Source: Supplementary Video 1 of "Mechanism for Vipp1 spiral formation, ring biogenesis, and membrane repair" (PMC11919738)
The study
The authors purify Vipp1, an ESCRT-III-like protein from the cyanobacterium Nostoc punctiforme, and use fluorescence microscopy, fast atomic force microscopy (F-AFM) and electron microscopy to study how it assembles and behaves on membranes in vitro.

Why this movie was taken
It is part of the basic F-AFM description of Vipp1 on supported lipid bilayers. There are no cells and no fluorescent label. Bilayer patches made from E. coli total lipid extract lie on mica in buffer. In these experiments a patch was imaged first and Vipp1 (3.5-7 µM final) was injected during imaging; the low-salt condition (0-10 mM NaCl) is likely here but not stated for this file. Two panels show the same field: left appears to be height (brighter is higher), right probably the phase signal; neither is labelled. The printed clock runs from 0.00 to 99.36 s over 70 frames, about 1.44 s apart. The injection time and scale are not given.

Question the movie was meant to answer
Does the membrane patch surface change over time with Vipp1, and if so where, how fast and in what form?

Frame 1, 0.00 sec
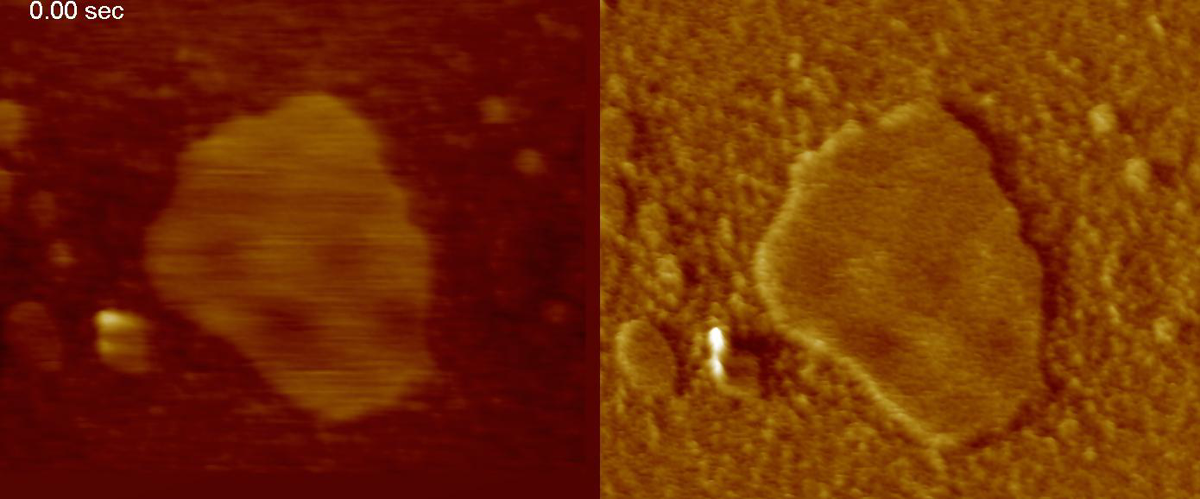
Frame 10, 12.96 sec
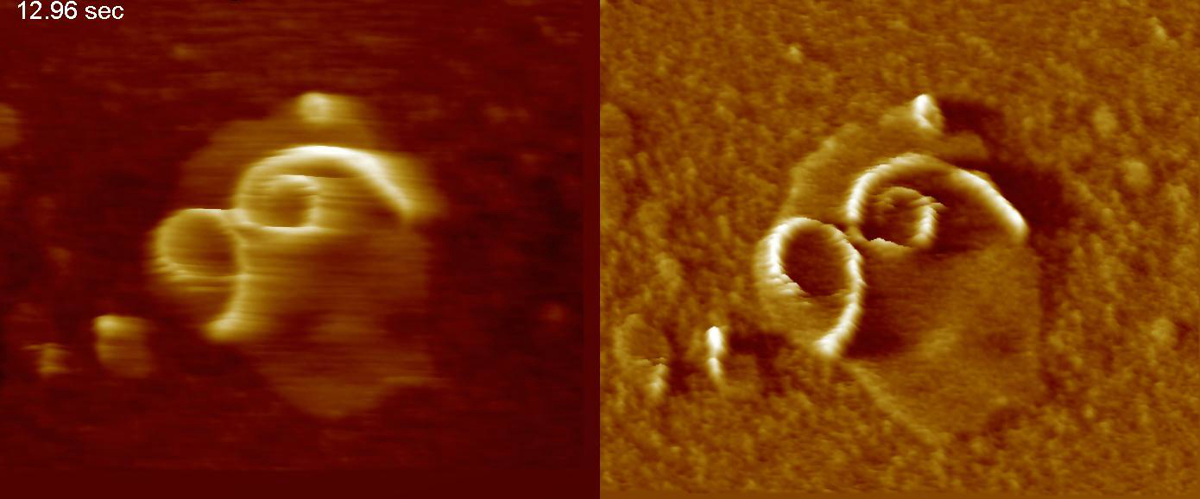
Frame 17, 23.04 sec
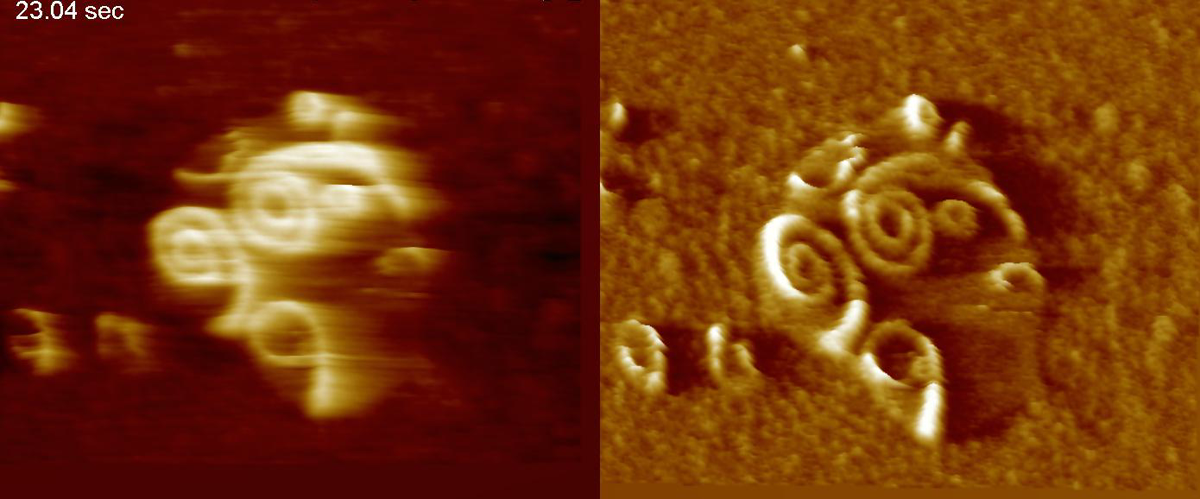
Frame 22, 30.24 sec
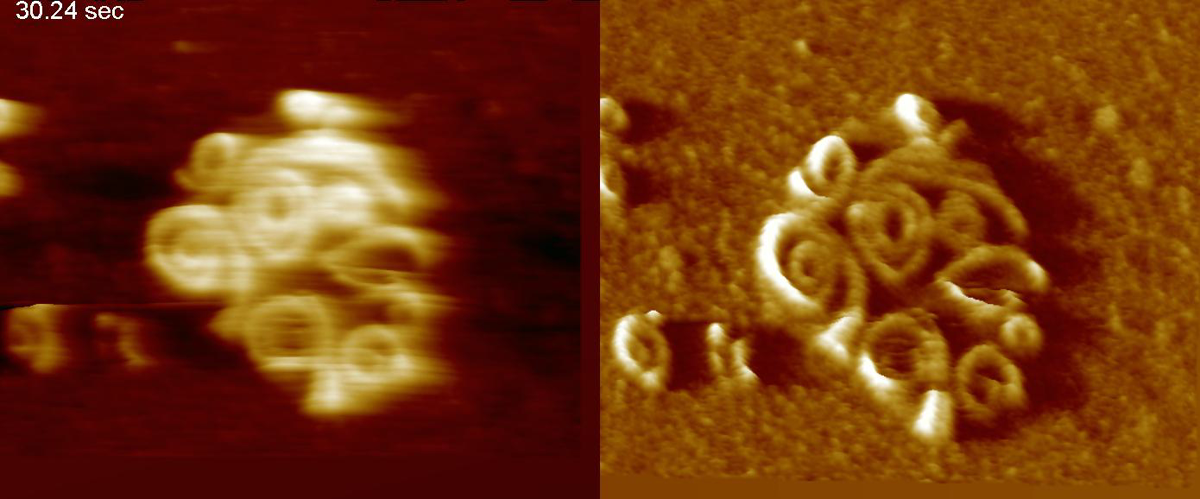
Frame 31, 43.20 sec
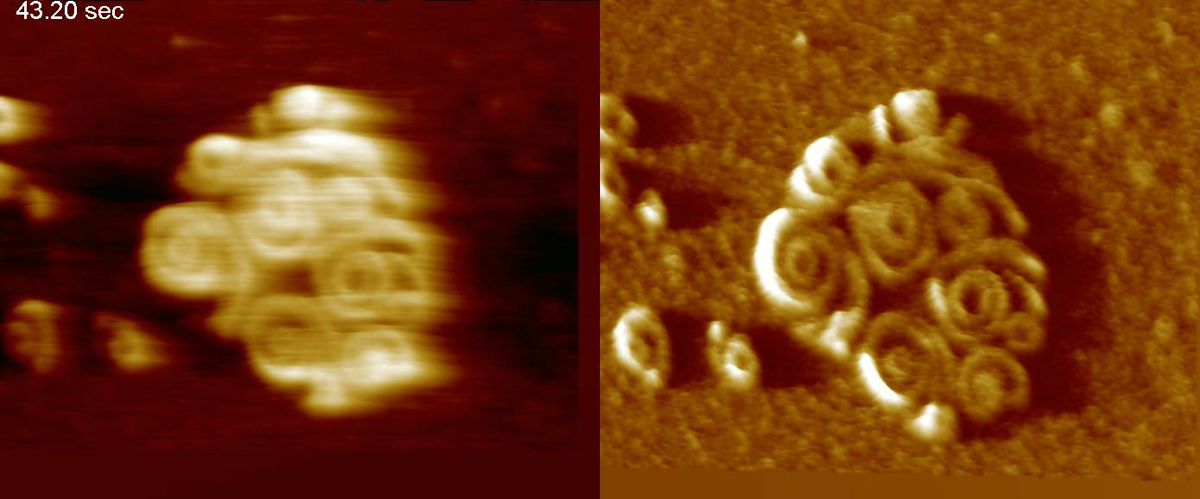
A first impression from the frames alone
Early loops shift across the membrane while their rim feet stay put, hinting at growth or feeding from the base. Seen: the second filament already carries a curl close to its foot at frame 8. By frame 10 its loop is larger and its far side lies farther from the same foot. The crest of the first filament also moves sideways across the bilayer between frames 6 and 8, then holds from frame 10. If subunits added only at the inner tip, polymer already laid down should not move. Inference: subunits may also add at or near the rim foot, or along the shaft, pushing weakly attached polymer over the face until contact between turns locks it. Alternatives are elastic relaxation of a loop growing at its tip, or dragging by the AFM tip, because the curls are ragged while they move. The later inward filling may use a different mode from this first extension.

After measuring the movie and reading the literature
Young Vipp1 loops move before they settle
In two of two traced Vipp1 filaments, the foot stays at the membrane rim while the young loop shifts by tens of nanometres across the bilayer and later settles; why it moves, why it stops and which end grows were not tested.

No test here shows which end of a Vipp1 filament grows. That needs labelled subunits or marks on the shaft, and the alignment test I could run split 5 to 5. What the movie does show is movement.

Two filaments start on opposite flanks of the patch, and in 2 of 2 the foot stays within about 5 px while the loop shifts by tens of pixels. Mica moves by at most about 3 px, so drift is excluded. On the left, the far point goes from 103 px from the foot at frame 8 to 129 px at frame 10, then stays at 125-133 px. On the right, the crest jumps about 48 px, roughly 43 nm, from frame 6 to 7 and then holds, earlier than the reader said. Foot-aligned contours on the left differ by 9-29 px before frame 10 and 5-7 px after; on the right the settling is gradual, with 12 px still at frames 10-11.

Elsewhere support is thinner. In Video 2 the top of one curl advances 86 px in 21 s as a shaft forms behind it, though its width changes and tip growth alone could do this. Later filaments in Video 1, strands in Video 3 and a bowing shaft in Extended Data Fig. 1c look similar by eye only.

Movement of old polymer rules out rigid inner-tip growth, but a pinned flexible filament lengthening at its free end would also swing and widen, so feeding from the base is not required. The alignment control was itself weak: 6 of 7 settled pairs lean to the foot, only 1 clearly. Length gain falls after settling, by half on the left but only from 49 to 36 px per frame on the right. Contact as the brake is untested and mixed, since the right crest holds before visible contact. Tip dragging contributes: one-row edges and squashed loops occur in frames 5-8, although sharp edges also occur in steady frames.

The source paper plots these same filaments (Fig. 3a, Extended Data Fig. 1a), calls them dynamic and draws growth at the free or inner end (Figs. 3d, 7b). I found no comment on loop motion; its source AFM PDFs were not opened. Snf7 assemblies are already known to be mobile early and to settle on crowding. The remaining new part is a rim-pinned Vipp1 case. A cited 2025 Vipp1 study was not available to me.

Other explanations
1. Subunits added at the foot or along the shaft (about 10%).
For: old polymer moves; 5 of 10 mobile frame pairs match better with free ends aligned, 2 of them clearly (filament 1 6->7, filament 2 8->9); length gain falls after settling.
Against: the other 5 of 10 match better foot-aligned, 3 clearly (filament 2 7->8; filament 1 5->6, 7->8). The 6->7 pair uses the squashed loop of frame 7. Filament 1 slows only from 49 to 36 px/frame, with a 57 px step after settling. Crowding alone could slow growth.
2. AFM dragging as the main cause (about 18%; no trace/retrace or force series to test it).
For: abrupt one-row edges and squashed loops in frames 5 and 7; tip disruption of weak contacts is published (abstract).
Against: filament 2 keeps its new outward position in frames 10-14, and one curl in Video 2 advances steadily at another frame rate. The sharp-edge marker is imperfect, since it also occurs in steady frames.
3. Mica or stage drift (under 1%): excluded by registration and fixed feet.
4. Hairpin held at both ends that lets go (about 5%): a lower strand runs toward the rim in frames 3-6, too ragged to trace.

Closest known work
PMC9023468 (Snf7 HS-AFM 2022; opened, passages read) is the nearest paper opened. Same: early assemblies on bilayers are highly mobile and remodel, then remodelling falls abruptly on crowding; filament can be fed from one spiral to another; elastic spring reading. Different: Snf7, not Vipp1; growth seen at the spiral periphery. Left as new: two Vipp1 filaments pinned at the rim whose loops shift before settling.
PMC13051332 (2026 review; opened, passages read; a second look-up in a check found no match): flat Vipp1 spirals, nothing on loop motion or growth end in those passages. It cites Pan et al. 2025 on Vipp1 on flat membranes, not found by my search, unread, may overlap.
PMC7496922 (tip effects in HS-AFM; abstract only): supports the dragging rival.
PMC11919686 (Vipp1 cryo-EM; abstract only): static structures.

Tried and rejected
Contours aligned by foot (tip growth) or free end (base feed), 60 jittered traces per pair. Control on settled pairs: median favours the foot in 6 of 7, but the 5-95% range excludes zero in only 1 of 7, so the control is weak. Mobile pairs: 5 of 10 foot (3 clear), 5 of 10 free end (2 clear). The test does not decide.
Line-to-line jitter was spoiled when neighbouring turns entered the window; not used. Alternating up/down scanning was suspected from squashed frames 5 and 7; drift values showed no clear alternation.
Slower length gain after settling was not used as evidence for two growth ends: filament 1 shows it weakly and crowding explains it.

